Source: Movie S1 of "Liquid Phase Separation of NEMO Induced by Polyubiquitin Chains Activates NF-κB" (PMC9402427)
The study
NEMO is a regulatory subunit of the IκB kinase (IKK) complex in NF-κB signalling. It has two domains that bind polyubiquitin chains, NUB and the zinc finger (ZF). The authors study purified proteins and living cells to learn how chain binding relates to NEMO behaviour and IKK activation.

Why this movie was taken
It compares NEMO with and without these domains. Human HCT116 colorectal carcinoma cells lacking endogenous NEMO and expressing GFP-TRAF6 were given back mCherry-tagged NEMO and stimulated with IL-1β (1 µg/ml). Four panels: full length (FL, top left), ΔNUB (top right), ΔZF (bottom left), ΔNUB-ZF lacking both (bottom right). The single cyan channel is presumably mCherry-NEMO in false colour; the caption does not say. Spinning disk confocal, 60× oil objective. The printed clock runs from 2.00 to 61.67 min; imaging began immediately after stimulation, but the clock's zero is not defined. Methods give 10 s intervals, though the file's frames average about 16 s. Scale bar 15 µm.

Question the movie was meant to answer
Does the distribution of NEMO in the cell change over about an hour with IL-1β, and does this depend on NUB, ZF or both?

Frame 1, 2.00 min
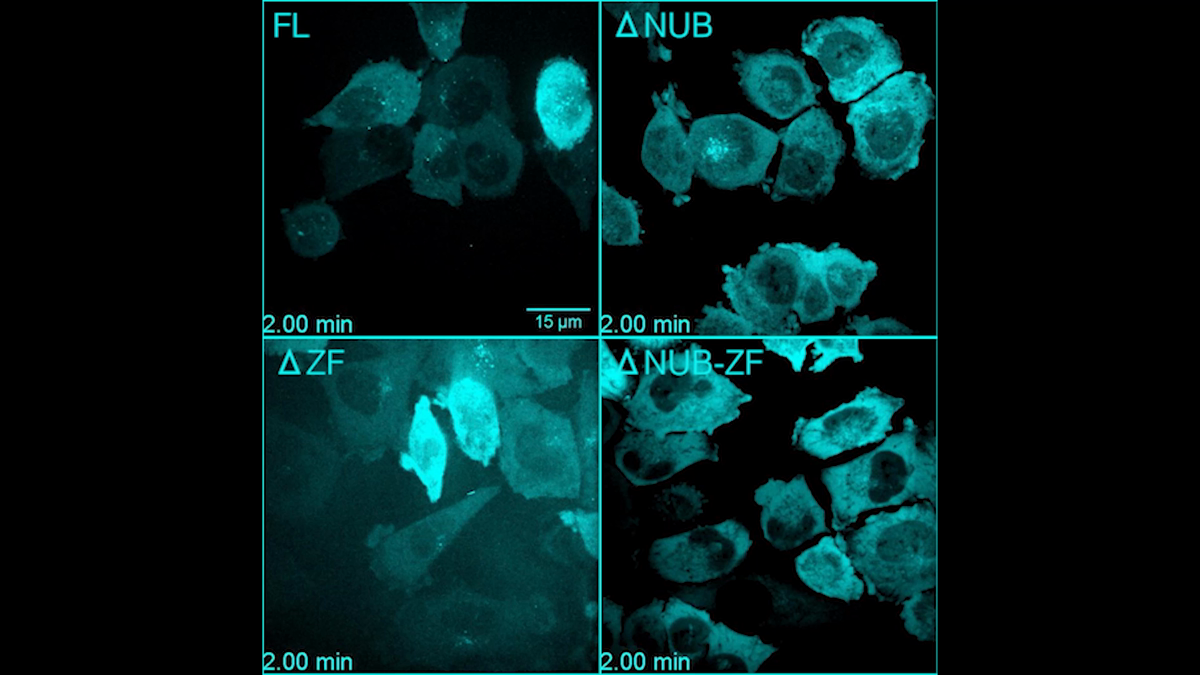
NEMO is the regulatory subunit of the IKK complex, which it holds together with the kinases IKKα and IKKβ. From other work, IL-1β engages its receptor, and MyD88 and IRAK kinases then recruit TRAF6. Lys63-linked and linear ubiquitin chains follow, and NEMO binds them through NUB and ZF, bringing IKK to where it is activated so that IκB is degraded and NF-κB freed. A long chain can hold several NEMO molecules, and a NEMO dimer with two kinds of binding site could bridge chains, so clustering is plausible. Deleting either site or both tests what clustering requires.

At 2 min most NEMO in all four lines is still spread through the cytoplasm and is usually lower in the nucleus, as expected of a largely soluble cytosolic complex. Full-length NEMO already forms scattered small foci in several cells. Some ΔZF cells hold grains beside the nucleus, and one ΔNUB cell has a marked juxtanuclear cluster while its neighbours look mostly diffuse. The double mutant shows no clear foci, only small dark gaps that are probably organelles excluding it.

Without an unstimulated frame, these early foci could be a rapid response or pre-existing, perhaps promoted by the expressed TRAF6. Expression also varies widely between cells, which could itself affect clustering.

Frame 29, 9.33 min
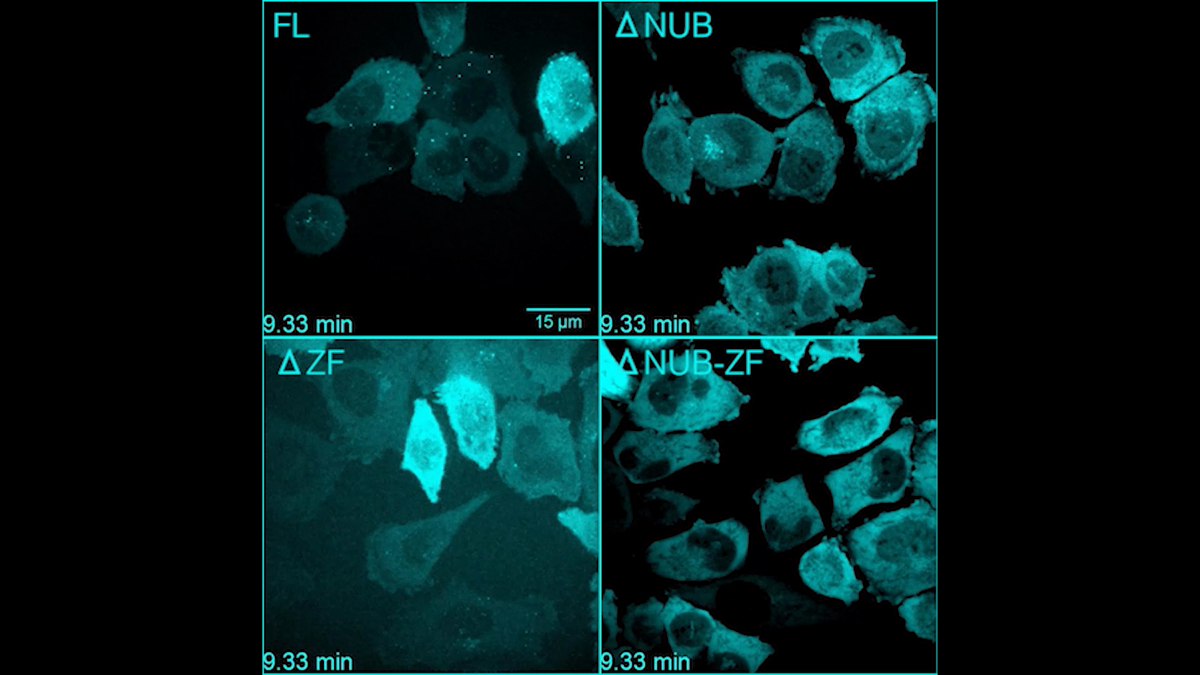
Full-length NEMO is now assembling new foci, probably as IL-1β-driven ubiquitin chains grow and gather IKK complexes. Sharp, bright points appear from about 4 min and are plainer by 9 min, notably in dim cells that showed few at the start. High NEMO expression is therefore not required. Many lie toward cell margins, fitting other work in which IL-1 recruits NEMO to receptor-associated sites, although no receptor or ubiquitin is labelled here. Most NEMO stays diffuse, so only a fraction is captured. A single optical plane could also let foci drift into view.

The mutants show no comparable wave. The ΔNUB juxtanuclear cluster persists with little change, more like a pre-existing accumulation than a new response. ΔZF grains beside the nucleus become fewer or fainter, but a ΔZF cell next to the bright pair, smooth at first, gains a few small points from about 7 min, so losing ZF does not abolish new clustering entirely. The double mutant stays diffuse. So far, this suggests that efficient clustering needs both domains, probably because cooperative binding stabilises the NEMO–chain network.

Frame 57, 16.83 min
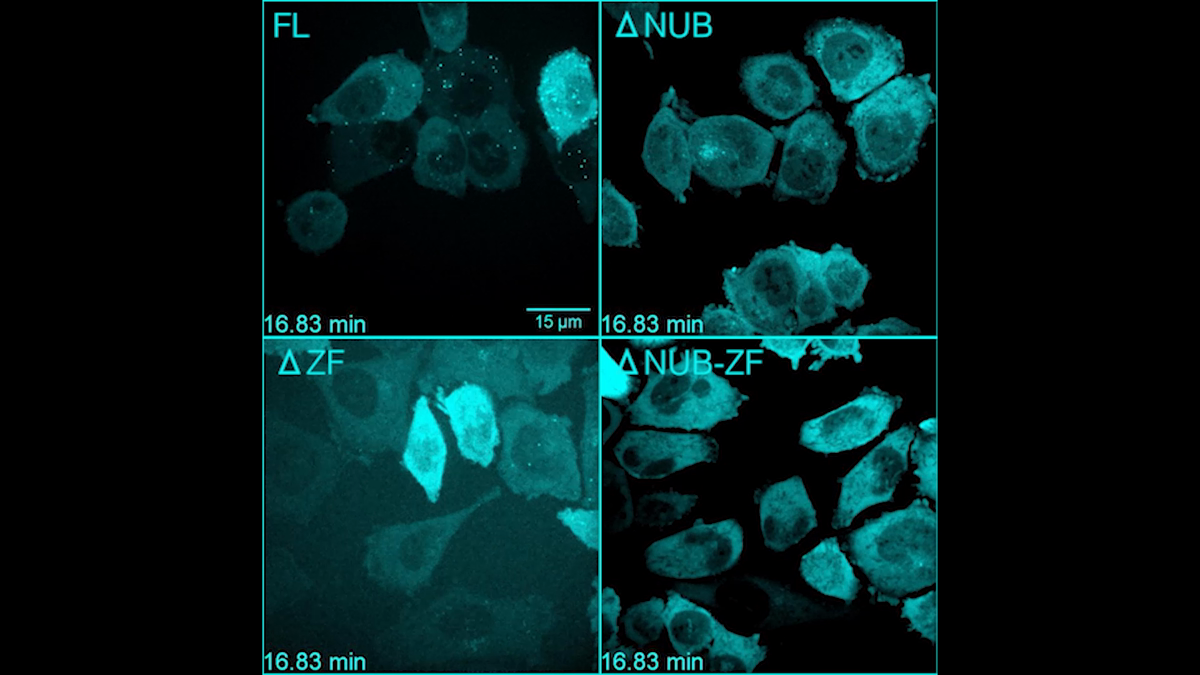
Full-length NEMO is still adding clusters, so capture probably still outruns release a quarter of an hour in. Distinct foci in the field rise from about 34 at 9 min to about 54 now, mostly in the dim cells. In the dim cell at the centre of the group they also grow brighter while its diffuse NEMO stays level, and several now lie over the cell body as well as near its margin. Continued chain growth could feed them, with movement inward or fusion placing some deeper, but individual foci cannot be tracked well enough to tell. The rounded cell loses much of its central cluster, so assemblies are not equally lasting, unless these left the focal plane. Diffuse NEMO remains abundant; its slight dimming in some cells could be bleaching and need not mean depletion into foci.

Single-domain mutants retain limited clustering. The first ΔNUB juxtanuclear accumulation persists, a second ΔNUB cell begins to gather small points beside its nucleus, and one ΔZF cell shows a few discrete points. The double mutant stays essentially diffuse, apart from one faint point beside the nucleus of a large, well-spread cell from about 15 min. Its cells reshape their edges meanwhile, so loss of clustering does not reflect immobile cells. Either domain alone may support weak assembly, but both appear needed for many distinct foci.

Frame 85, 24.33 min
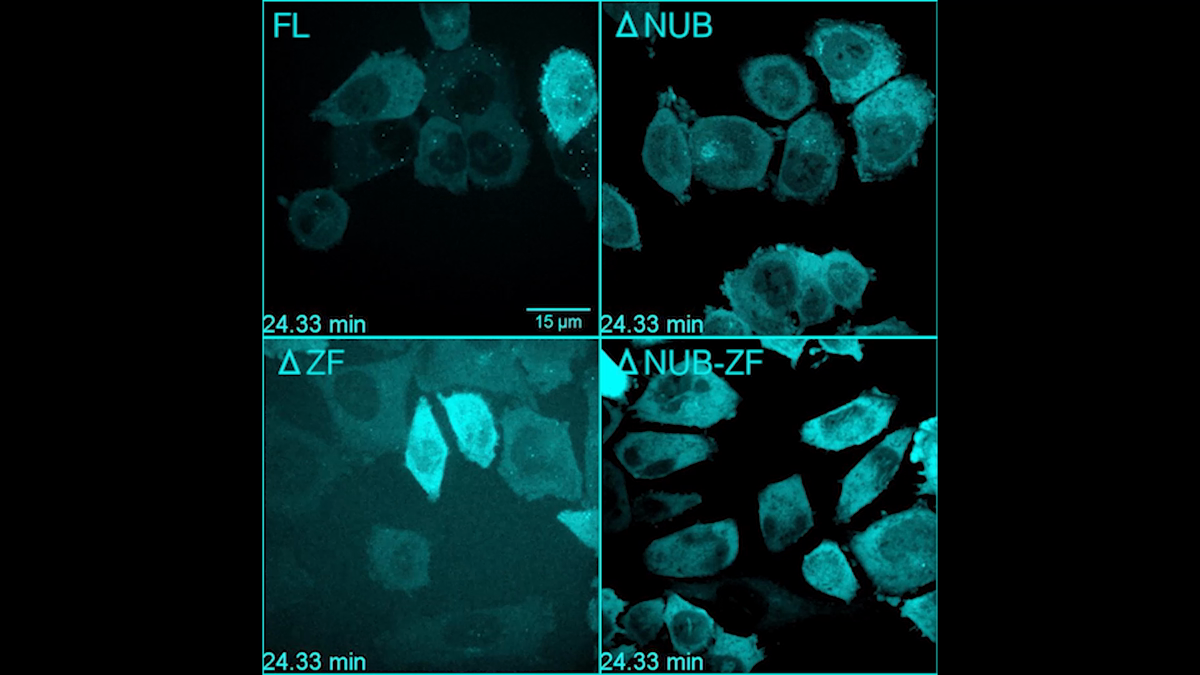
Full-length NEMO reaches its greatest number of foci, about 60 in the field near 20–22 min, and the foci in some cells then start to dim. In the dim cell at the centre of the group the foci are as numerous at 24 min as at 18, but the brightest have lost roughly 40% of their intensity, while its diffuse NEMO has not changed. Bleaching of the whole pool therefore does not explain the fall; each focus is probably holding less NEMO, unless the foci have moved out of focus. Its brightest neighbour keeps bright foci, the dim cell beside that one keeps its number, and the dim cell below the tapered one gains some, so the cells are not in step. In other work, deubiquitinases such as CYLD and A20 restrain this pathway, and trimming of chains could release NEMO. In vitro, however, NEMO assemblies made with linear chains outlasted cleavage of the chains (PMC9889916), so trimming alone may not be enough.

The mutants still show no wave of new foci. Both ΔNUB juxtanuclear accumulations persist; the second shows small points beside a sharply outlined nucleus, so a focal shift is an unlikely reason for it. A few weak points remain in one ΔZF cell and appear in its upper neighbour, and NEMO lacking both domains stays diffuse except for the one faint point. One elongated ΔZF cell abruptly pulls in its long process between about 20.7 and 22 min, probably as adhesion fails and actomyosin contracts. Its NEMO stays diffuse, so this shape change brings no visible clustering.

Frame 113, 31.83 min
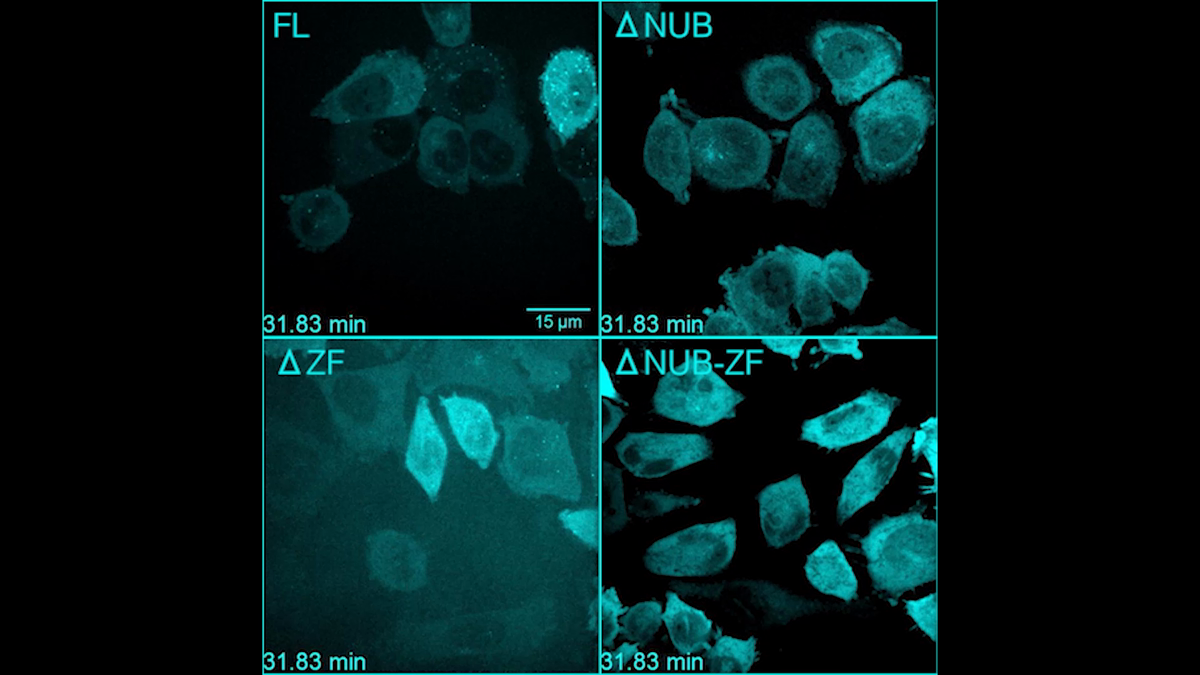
Full-length NEMO still holds about 50 clusters half an hour in, but the cells are parting ways. In the dim cell at the centre of the group, the foci along the margin, over the cytoplasm and in the patch beside the nucleus stay present throughout, yet they keep fading, to about half their peak brightness. The dim cell next to the brightest one now has fewer and fainter points. The brightest cell does the opposite, with more of its foci standing clear of the diffuse NEMO than at 24 min. Chain synthesis and trimming are probably both continuing, so NEMO is captured and released at different rates in different cells, though focal drift could contribute.

NEMO lacking NUB brightens further beside the nucleus in the second cell, especially from about 28–30 min, as the first cell's accumulation softens. The second cell's nuclear outline blurs at the same time, so a shifted focal plane could have strengthened this patch. ZF alone may allow some local accumulation, but not the many separate foci of full-length NEMO. ΔZF keeps a few weak points in two cells. The double mutant remains essentially diffuse: its one faint point fades by about 31 min, as the large cell that held it starts to draw in its margin and leaves thin strands, probably retraction fibres.

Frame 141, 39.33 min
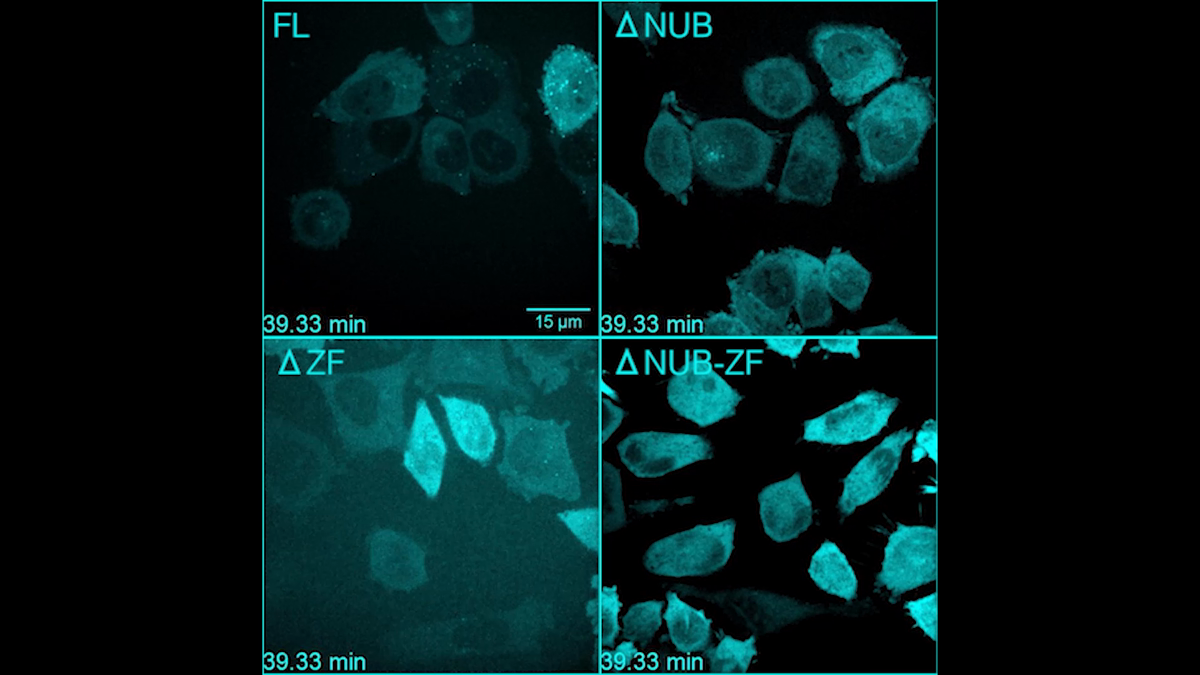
Full-length NEMO still holds clusters, but cells are diverging in how many they keep. The brightest cell retains many intense foci. The dim cell at the centre of the group keeps distinct points over its cytoplasm, but late in the interval its marginal row breaks up and the patch beside its nucleus, still present, grows fainter. The two cells below it show fewer edge foci. Chain trimming may now outpace synthesis in some cells, although bleaching or focal drift would also thin out weak foci.

The second ΔNUB cell's juxtanuclear brightening fades by 37–39 min as its nuclear outline sharpens, so part of its rise was probably a focal shift. The first cell's cluster resolves into compact points from about 34 min. ΔZF retains only weak points.

The double mutant stays diffuse even as its large, well-spread cell goes on drawing in its margin, leaving more thin strands that are probably retraction fibres. Its cells remain motile without NEMO clustering.

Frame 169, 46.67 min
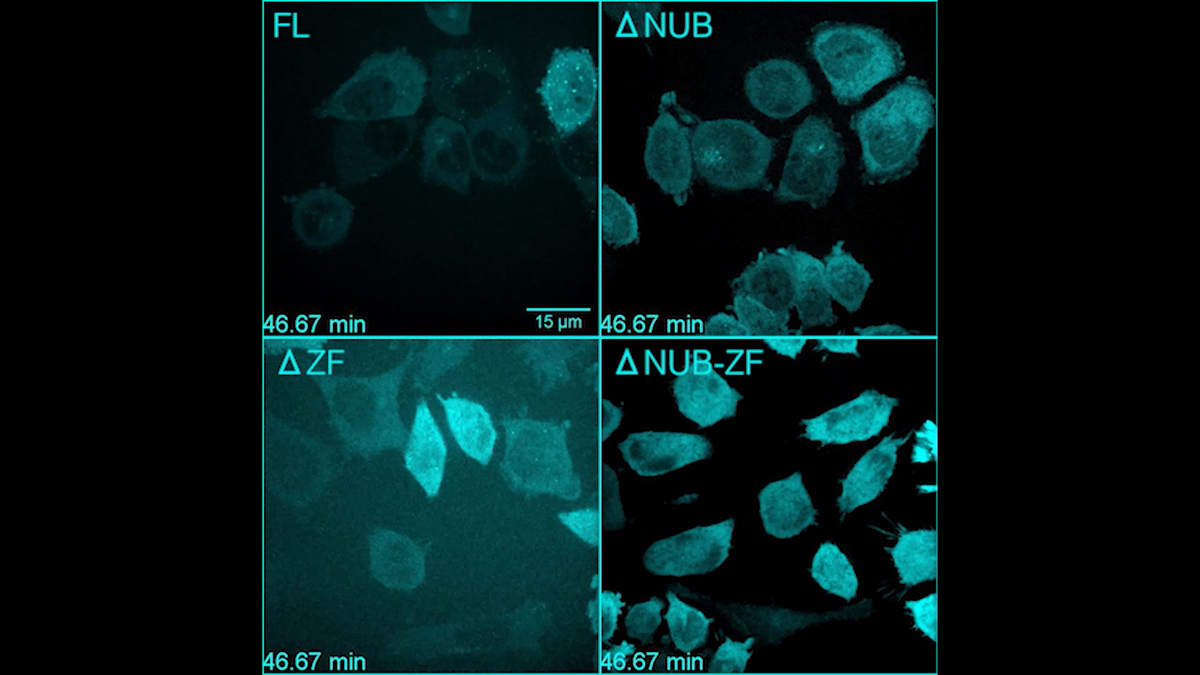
Full-length NEMO is now losing clusters across most cells, extending the uneven decline seen at 39 min; distinct foci in the field fall from about 44 to 26. The dim cell at the centre of the group retains mostly weak points and its neighbours have few left, although diffuse NEMO in that central cell has hardly dimmed. Bleaching may help weak foci drop from view, but net release from clusters, for example by chain trimming, fits better. The brightest cell keeps about 20 foci, as bright above their surroundings as before even while its diffuse NEMO dims, so capture there has not failed.

The second ΔNUB cell brightens beside its nucleus again from about 43 min, and by 45–46 min the patch contains small points. The first cell keeps its cluster. A shifting focal plane could bring the same structure back into view, so recurrence favours a real juxtanuclear accumulation. ZF-dependent chain binding is one candidate for holding NEMO there.

ΔZF still shows only a few weak points. The double mutant stays diffuse while a thin strip between cells shrinks to a remnant and another margin pulls back, exposing probable retraction fibres.

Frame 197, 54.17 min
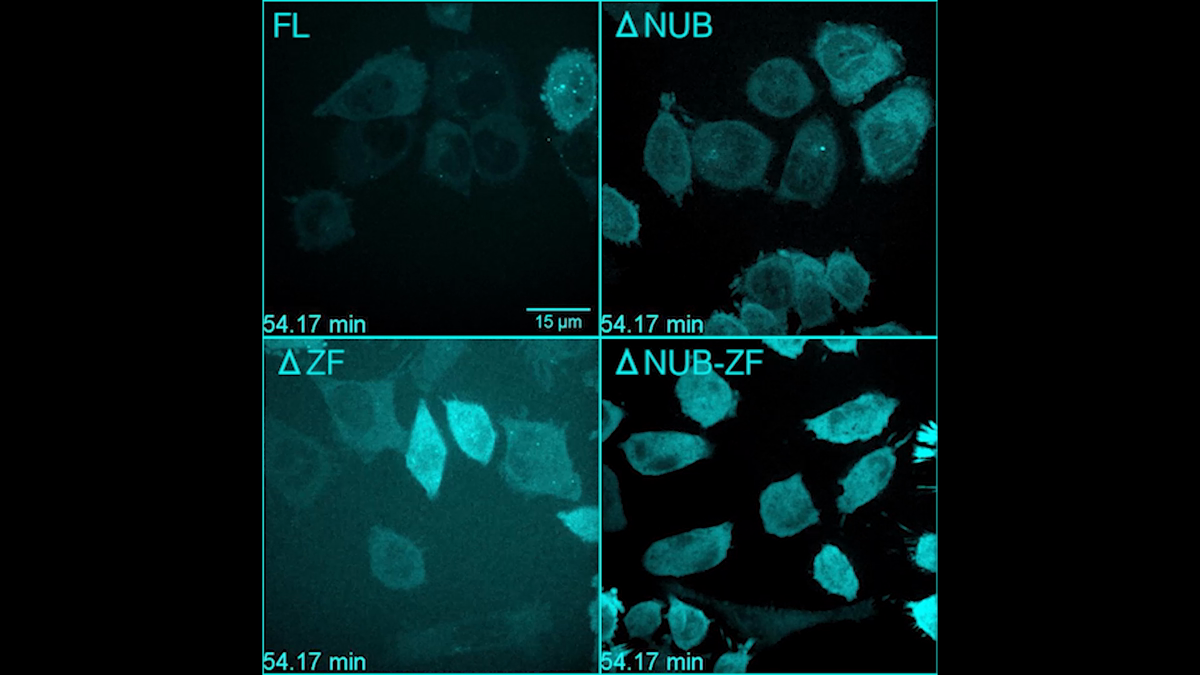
Full-length NEMO regroups in the brightest cell. Its foci thin to about nine by 51–52 min, then more points crowd beside the nucleus, and by about 53–54 min one body there is more than twice the area of the others. Small assemblies may be fusing, as liquid-like NEMO–chain condensates would, or several may simply be packed too closely to separate. The points draw together between frames, but no single fusion can be followed, and a shifted focal plane could also change which foci are seen. Most dimmer cells keep only a few faint points, so the decline continues there, with bleaching still a possible contributor.

NEMO lacking NUB shows a related change: one juxtanuclear patch gives way to a single bright point, while the neighbouring cell's cluster fades to one or two faint points. ZF may therefore support compact assembly locally, but still not many dispersed foci.

ΔZF keeps a few weak points. The double mutant stays diffuse while its thin strip between cells disappears by 49 min and cells near the margin retract further, leaving strands behind.

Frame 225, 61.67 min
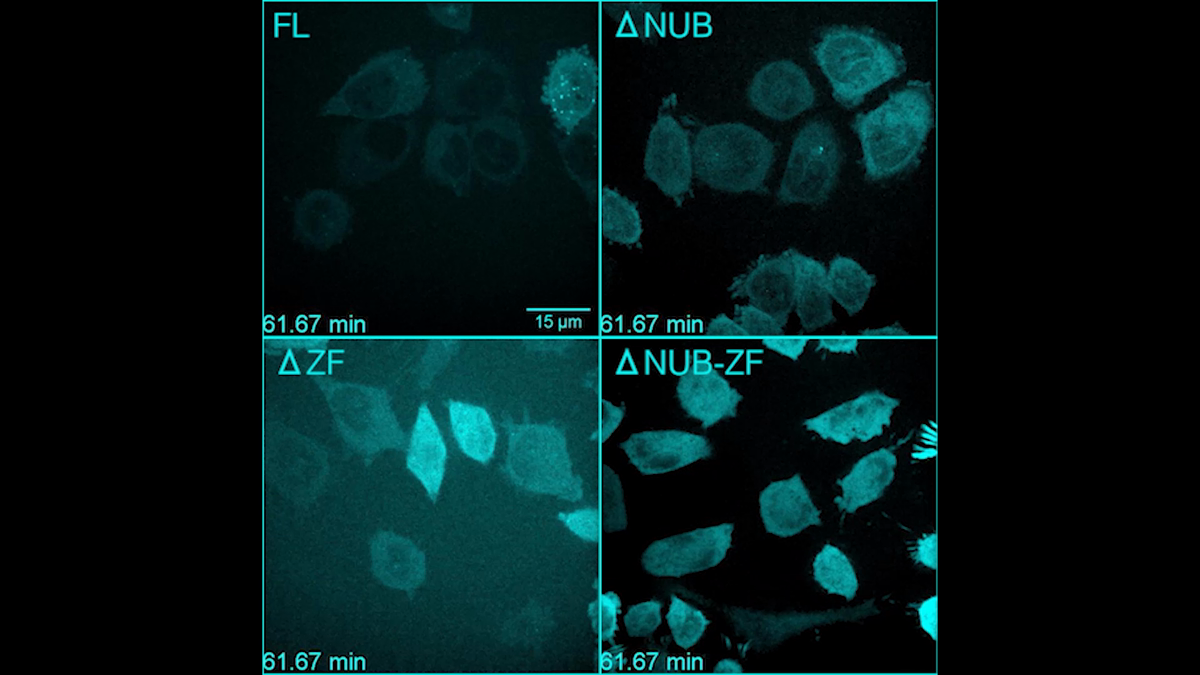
Full-length NEMO still holds clusters after an hour, but only the brightest cell keeps many. Its large juxtanuclear body is last clear at about 57 min and only foci of ordinary size remain, roughly as many as before. This weakens my fusion reading at 54 min: lasting coarsening should not reverse so soon, so a focal shift, packing or continuing exchange is more likely. These foci stand as far above their surroundings as they did at 20 min, although diffuse NEMO in the cell has dimmed by nearly half, so clusters there are still retaining or recruiting NEMO. Dimmer cells retain very few points, consistent with net release of NEMO, with bleaching adding to it.

In ΔNUB, the single bright juxtanuclear point dims from about 57 min but is still distinct at the end, while its neighbour's points nearly vanish; changing focus limits any claim of disassembly. ΔZF's few weak points also become hard to find. The double mutant stays diffuse while cells at the margin draw back along retraction fibres.

Overall, many dispersed NEMO foci appear to require both NUB and ZF, probably through multivalent chain binding. Each domain alone leaves only sparse or juxtanuclear accumulations. IKK activity was not measured here.

